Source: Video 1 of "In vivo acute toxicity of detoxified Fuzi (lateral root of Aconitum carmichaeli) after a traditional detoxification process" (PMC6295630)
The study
Fuzi, the lateral root of Aconitum carmichaeli, contains aconitine alkaloids that act on voltage-dependent sodium channels of heart, nerve and muscle. It is traditionally boiled for a long time before use. The authors test extract boiled for 2 h (FZ-120) in mice and zebrafish larvae, and analyse its chemistry.

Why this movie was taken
It shows a larva from the normal (untreated) control group, for comparison with movies of larvae kept in FZ-120. Larvae are wild-type AB strain; exposure started at 2 days post fertilisation and lasted 3 days, after which organs were viewed under a microscope. Single panel, transmitted light, with no fluorescent marker; colours are natural pigment and illumination. The frames carry no labels, clock or scale bar; frame interval and magnification are not stated. Of 298 frames about 250 are distinct, so some are repeats.

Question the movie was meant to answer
What does the heartbeat of an untreated larva look like, and how regular is its rhythm?

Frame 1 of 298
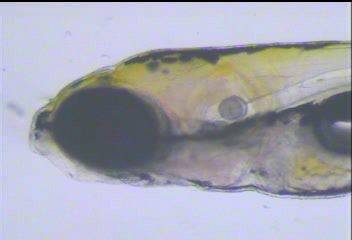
The heart of this larva, about 5 days old if filmed straight after the treatment period, is a two-chambered pump tucked under the throat, between the jaw and gill region and the liver and gut. In zebrafish generally, pacemaker cells where the veins enter the atrium start each beat. The impulse crosses the atrium, slows at the atrioventricular canal, then spreads through the ventricle, so the atrium fills the ventricle before it ejects blood toward the gills. Voltage-gated sodium channels help drive the fast upstroke of each action potential. Aconitine keeps those channels from closing properly, which can trigger extra beats or break the atrium-to-ventricle sequence. This untreated animal supplies the normal rhythm against which FZ-120 larvae will be judged.

The larva looks healthy. It has a heavily pigmented eye, a dense round otolith in the ear behind it, a clear notochord and a gas-filled swim bladder, seen as a dark rim around a bright centre. The belly outline is smooth, with no ballooned pericardium to suggest fluid backing up behind a failing heart. The pinkish tissue behind and below the eye is probably blood in the heart and gill region. A single frame cannot show the phase of the beat or its regularity.

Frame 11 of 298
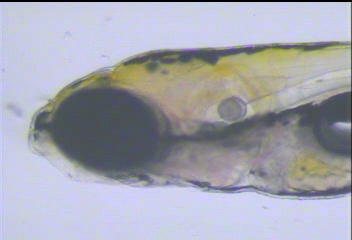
The heart is beating, and blood appears to move through its chambers in a repeating order. Behind the eye and just ahead of the liver, a redder patch gathers at the rear of the heart region by frame 4, fades by frame 6, then returns in the same place by frame 9 and is pale again by frame 11. This supports the earlier reading of the pink area as blood in the heart. The rear patch is probably the atrium filling from the veins, with its fading marking the emptying toward the ventricle, but the chamber walls are too faint to confirm this.

The two fillings are about five frames apart, fitting a steady pacemaker. Two cycles cannot establish regularity, and with an unknown frame interval and repeated frames they give no rate. The jaw and trunk stay still, so the blood shift is not explained by gulping or swimming.

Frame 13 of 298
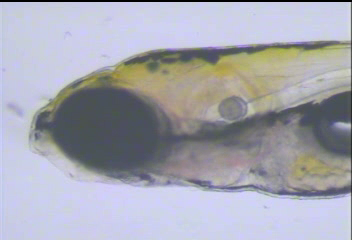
The heart has begun another filling. Its rear end, just in front of the liver, is pale at frames 11 and 12 and turns distinctly redder by frame 13, as red cells collect again in what is probably the atrium. The tissue nearer the belly wall goes the other way, pinkish at frame 11 and paler at frame 13. This would fit a ventricle that held blood while the atrium was empty and has since ejected it. A faint pink streak running forward toward the gills at frame 13 could be part of that outflow, though the outlet cannot be traced.

This is the third reddening, after frames 4 and 9, but frame 13 catches only the start of the filling. Its four-frame distance from frame 9 is therefore no sign of an early beat. The emptied atrium is the sharper marker, and it appears at frames 1, 6 and 11, about five frames apart. So far no filling has been skipped.

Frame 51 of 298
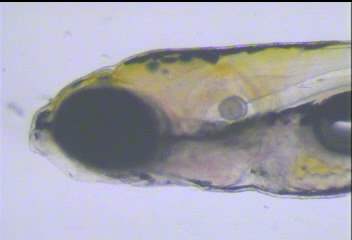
The heart beats about seven more times in this interval, each time passing blood from the rear patch, the probable atrium, to the tissue near the belly wall, the probable ventricle. The abrupt handovers end at about frames 17, 23, 27, 33, 39, 45 and 50, so they are four to six frames apart, and none is missing. Frames 26 and 32 show the atrium full, while frames 45 and 51 catch it empty with pink low in the ventricle. Opposite filling of the two places on every beat supports the two-chamber reading, though the walls remain unresolved.

The even spacing fits a steady pacemaker with each atrial beat conducted. Because roughly one frame in six is a repeat, the differences of a frame or so between beats are no larger than the sampling would give.

The belly outline shows no pericardial swelling, and the jaw stays still, so gulping is an unlikely cause of the blood shifts.

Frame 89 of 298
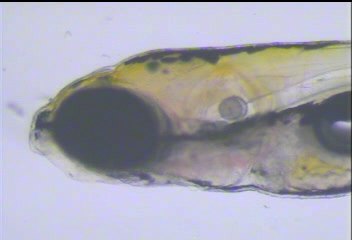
The heart keeps its beat through about six more handovers, and the probable atrium is filling again at the end of this interval. At frame 51 the atrium is pale and the ventricle holds the blood. The atrium then refills and empties repeatedly, with handovers ending at about frames 56, 62, 67, 73, 79 and 85, five or six frames apart. By frame 89 red cells form a compact patch just ahead of the liver while the tissue below looks paler. The two chambers stay in opposite phase on every beat, as expected when each atrial impulse is conducted to the ventricle, although neither wall can be traced.

The spacing is the same as before, with no pause and no extra emptying between beats. This supports a steady pacemaker.

Blood returns to the same site without the heart region swelling, so there is no visible sign of congestion. The snout and jaw hold still.

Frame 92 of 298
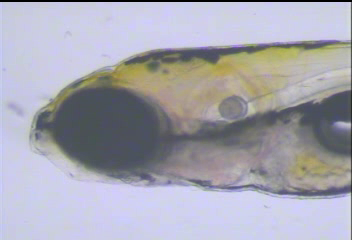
The atrium passes its blood to the ventricle, and here consecutive frames allow one handover to be followed. Red cells fill the patch just ahead of the liver at frames 89 and 90. By frame 91 that patch has faded and the tissue below it, near the belly wall, has turned from pale to pink, and it stays pink at frame 92. Loss in one place and gain in the other within about one frame fits a brisk atrial contraction pushing blood through the atrioventricular canal into a relaxed ventricle. This is strong support for the two-chamber reading, though neither wall nor the valve can be seen.

A faint pinkish-purple streak lies behind the heart, along the front of the liver, where a vein leading to the atrium could run. It does not change clearly over these frames, so its link to the beat is only a guess here.

The interval covers only part of one beat, so it shows normal chamber order, not regularity.

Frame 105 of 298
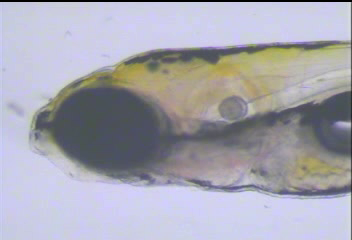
The heart completes two more atrium-to-ventricle handovers. Blood starts in the probable ventricle, pink near the belly wall at frame 92. Red cells are back in the rear patch, the probable atrium, by frame 96, and at frame 97 that patch has paled while pink appears lower down. The atrium refills by frame 99, is full at frames 101 and 102, and empties again by frame 103. A faint red patch has returned at the rear by frame 105, with paler tissue below.

The handovers at frames 96 to 97 and 102 to 103 look like the one at 90 to 91 and follow it at six-frame intervals. Each interval contains one repeated frame, so a beat lasts about five distinct images. Each atrial emptying has its matching ventricular filling and there is no pause, which fits steady pacing and conduction.

The snout and jaw stay still, so gulping does not explain the blood shifts.

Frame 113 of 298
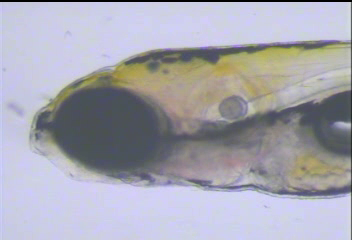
The heart completes another atrium-to-ventricle handover and then refills. The rear patch, the probable atrium, goes from faintly red at frame 105 to full at frame 107 and is already fading at frame 108. By frame 109 it is pale and the pink lies lower, toward the belly wall. At frame 110 blood starts to reappear at the rear as the lower pink weakens, and the atrium is filling again by frames 112 and 113. The emptying takes one or two frames while the return is slower, as expected if a quick atrial contraction alternates with a longer filling phase.

The handovers ending at frames 91, 97, 103 and 109 are six frames apart, with one repeated frame in each interval. The four-to-five-frame filling intervals estimated at first were therefore a little short. That even spacing supports steady pacing, within the limit of about one frame. The snout stays still.

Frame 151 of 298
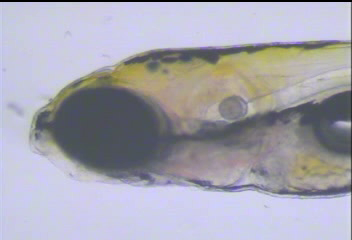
The heart beats about seven more times, and the interval ends as the atrium begins to fill. Red cells fill the rear patch just ahead of the liver at frames 113 and 119, and each time the next frame shows the pink shifted toward the belly wall. Further handovers end at about frames 126, 132, 136, 142 and 148, four to six frames apart. At frame 148 the ventricle holds the blood. By frame 151 it has paled, and a faint blush is returning at the rear, with some pink forward toward the gills that may be the ejected blood.

The weak atrial patches at frames 126 and 151 therefore belong to different phases of separate beats: just emptied at 126, and starting to refill at 151. Nothing suggests one prolonged emptying.

Each atrial emptying is matched by a ventricular filling, with no missed or extra beat apparent. The snout and jaw stay still, and the heart region shows no swelling.

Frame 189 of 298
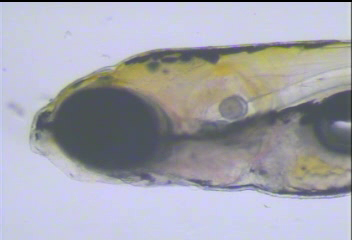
The heart completes about seven more beats, and the last one leaves the atrium empty and the ventricle holding blood. Red cells are in the rear patch, the probable atrium, at frames 157 and 176, but it empties and refills between them. Handovers end at about frames 154, 160, 166, 171, 177, 183 and 189, five or six frames apart. At frames 183 and 189 the patch is pale and a diffuse pink lies toward the belly wall, so the atrium has just passed its blood on.

The pinkish streak along the front of the liver is distinct at frame 189 while the atrium is empty. It could be venous blood waiting to enter, though the vein is not resolved.

The even spacing, without a pause or an extra emptying, is what a steady pacemaker with each beat conducted would give. The heart region does not swell and the jaw stays still, so nothing suggests congestion or gulping.

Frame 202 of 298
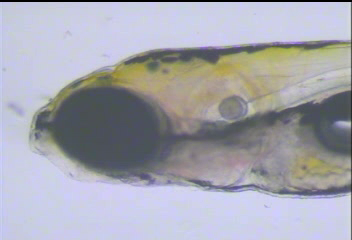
The heart runs through two complete beats and starts a third filling. The rear patch, pale at frame 189 and only faintly pink at frame 191, is red at frame 193, fades by frame 195, is red again at frame 198 and pale by frame 200, then returns as a small blush at frame 202. At frame 200 the pink lies lower and more diffusely toward the belly wall, as the atrium has just passed its blood into the ventricle.

The handovers fall between frames 193 and 194 and between 199 and 200, six frames apart and five or six after the one ending at frame 189. Frame 202 catches only the beginning of a filling, so its four-frame distance from frame 198 is not a short beat.

The spacing is the same as in earlier stretches, which fits a steady pacemaker with each atrial beat conducted. The chamber walls remain untraced, so one-to-one conduction is inferred from the matched blood shifts.

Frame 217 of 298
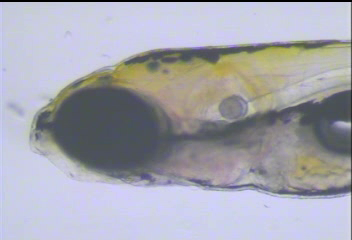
The heart passes blood from atrium to ventricle three times and ends this interval with the atrium empty. The rear patch, reddening at frame 202, is full at frames 204 and 205. It is pale at frame 206 with pink low in the ventricle, and still weak at frame 207. It is red again by frame 209, and by frame 212 it has emptied once more as pink spreads toward the belly wall. A third filling is visible at frame 215 and is gone by frame 217, where the pink again lies lower.

The handovers between frames 205 and 206, 211 and 212, and 216 and 217 are five or six frames apart, as before. This stretch therefore holds successive ordinary beats, with no long one.

A pinkish-purple streak along the front of the liver is evident at frame 217 with the atrium pale, as at frame 189. This adds modest support to the guess that venous blood waits there while the atrium is contracted. The heart region remains unswollen.

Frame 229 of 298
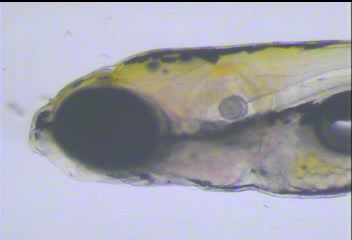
The heart completes two more filling and emptying cycles. The rear patch, the probable atrium, is pale at frame 217, red at frame 221 and pale again by frame 223. Red cells are back at frames 225 and 227, then disperse by frame 229, leaving a diffuse pink toward the belly wall like that after earlier handovers. Blood is thus collecting and leaving again within each cycle, with no sign of an atrium that stays full, as might follow if beats failed to conduct.

The pale phases at frames 217, 223 and 229 are six frames apart, in step with the six-frame handovers around frames 189 to 202. About one frame in six is a repeat, so a steady beat of roughly five distinct frames spans five or six. This fits regular pacing, and no extra emptying occurs between these beats. The snout and jaw stay still.

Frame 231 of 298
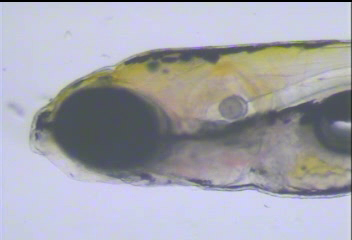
The atrium has started to refill while the ventricle empties. At frame 229 the rear patch ahead of the liver is pale and diffuse pink lies toward the belly wall. At frame 230 the ventricle still holds blood, but pink is also appearing forward toward the gills, which may be the first ejected blood. By frame 231 red cells have returned to the rear patch and the tissue below has turned paler, which fits ejection into the outflow as the atrium relaxes and takes in blood. The pinkish-purple streak along the front of the liver, visible at frame 229, has faded by frame 231. Its loss as the atrium reddens modestly supports the guess that it is venous blood waiting to enter.

The atrium takes two frames to go from empty to clearly red, and a handover takes about one, in keeping with the earlier reading that filling is the slower phase. The refill comes when the five-to-six-frame cycle predicts, but this is only part of one beat.

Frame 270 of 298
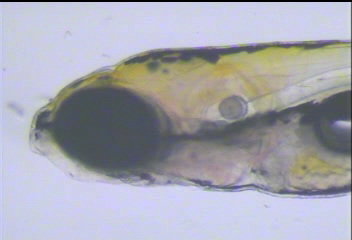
The heart completes about seven more beats, and its probable atrium is empty again at the end of this interval. Red cells fill the rear patch ahead of the liver at frames 231, 237, 244, 251 and 257, each in a different beat, and the patch is scarcely visible at frame 270, when pink lies toward the belly wall. Between those views the atrium empties into the ventricle each time, with handovers ending at about frames 235, 241, 246, 252, 258, 264 and 268. The spacing is four to six frames, as before, with no dropped or extra beat apparent.

At frame 270 a pinkish streak again lies along the front of the liver while the atrium is pale. This recurring pairing modestly favours venous blood waiting to enter, though the vein itself is not resolved.

The heart region stays unswollen, so there is still no sign of congestion, and the steady snout and jaw make gulping an unlikely cause of the blood shifts.

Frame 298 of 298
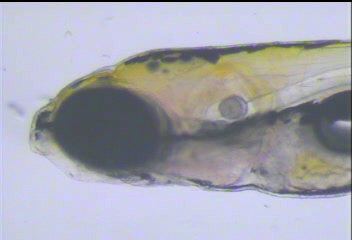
The heart beats five more times as the movie ends, and the last beat leaves the probable atrium empty. The rear patch ahead of the liver is pale at frame 270, pale at frame 275 with pink in the ventricle, clearly red at frames 279 and 284, filling again at frame 289 and pale by frame 298. Handovers end at about frames 274, 280, 286, 292 and 298, six frames apart, each with one repeated frame in it.

Across the movie, this untreated larva passes blood from atrium to ventricle about 52 times. The mean interval is 4.8 distinct images (5.7 frames of the file), individual intervals vary by about 5 per cent, and the longest is only a tenth above the mean. A dropped beat would leave a gap about twice as long, and none occurs. With no pericardial swelling either, this fits a regular, conducted rhythm. Variation smaller than about half an image is beyond the sampling, and without a stated frame interval the true rate is unknown.

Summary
The larval heart drives circulation with two chambers in series. In zebrafish, pacemaker cells at the venous inlet start each beat, the atrium contracts first, and a delay at the atrioventricular canal lets the ventricle fill before it ejects toward the gills. Here red cells serve as the natural tracer. They gather just ahead of the liver, in the probable atrium, then shift within one or two frames to the tissue near the belly wall, the probable ventricle, as at frames 90 to 91, 96 to 97, 102 to 103 and 108 to 109. As the ventricle pales and the atrium refills, a fainter pink appears forward, toward the gills (frame 230), probably the outflow. The atrium empties in roughly a quarter of the cycle and refills over about two thirds of it. This order repeats about 52 times, to the last frame. The heart region never swells, so no congestion is apparent. Chamber walls and valves stay unresolved, so chamber identities are inferred from position and timing.

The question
The movie answers most of it. The untreated heartbeat appears as a repeated shift of blood from a compact rear patch to a more diffuse area nearer the belly wall. Followed through every frame, the rhythm is regular: about 52 handovers, 4.8 distinct images apart on average (5.7 frames of the file), varying by about 5 per cent, with each atrial emptying matched by a ventricular filling. No interval is more than about a tenth above the mean, so no beat is dropped. In both companion movies of FZ-120 larvae the beat shows one gap about twice the usual length, so a missed beat would be visible. Irregularity smaller than about half an image cannot be tested.

The true rate remains unknown. If the file plays at 30 frames per second, which is inferred from the pattern of repeats, the heart would beat about 310 times a minute. Untreated larvae of 5 to 7 days were measured near 190 (PMC11413934), so the playback is probably faster than life. This movie alone cannot show any FZ-120 effect.

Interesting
First, a pinkish streak along the front of the liver pulses in step with the beat, strongest while the atrium is empty (frames 189, 217, 223 and 270). It could be venous blood waiting to enter, though tissue tugged by the heart might also do this. Confidence in the timing is good; in the identity, low to moderate. High-speed imaging of a larva with fluorescent red cells and vessel walls would test it.

Second, the jaw stays still throughout, although larvae of this age often make mouth and gill movements. The larva may be anaesthetised, or simply resting. This matters because tricaine, a common fish anaesthetic, blocks voltage-gated sodium channels, the same channel family that aconitine acts on, and the heart becomes more sensitive to it as fish mature (PMC4121177). The stillness is clear; its cause is a guess. Checking the protocol and filming with and without tricaine would test it.

Third, blood looks compact in the probable atrium (frame 119) but diffuse in the probable ventricle (frame 148). The ventricle's thicker, trabeculated wall could spread the blood or hide it, though depth or focus could do the same. Confidence is low. Light-sheet imaging of labelled muscle and red cells would separate these.

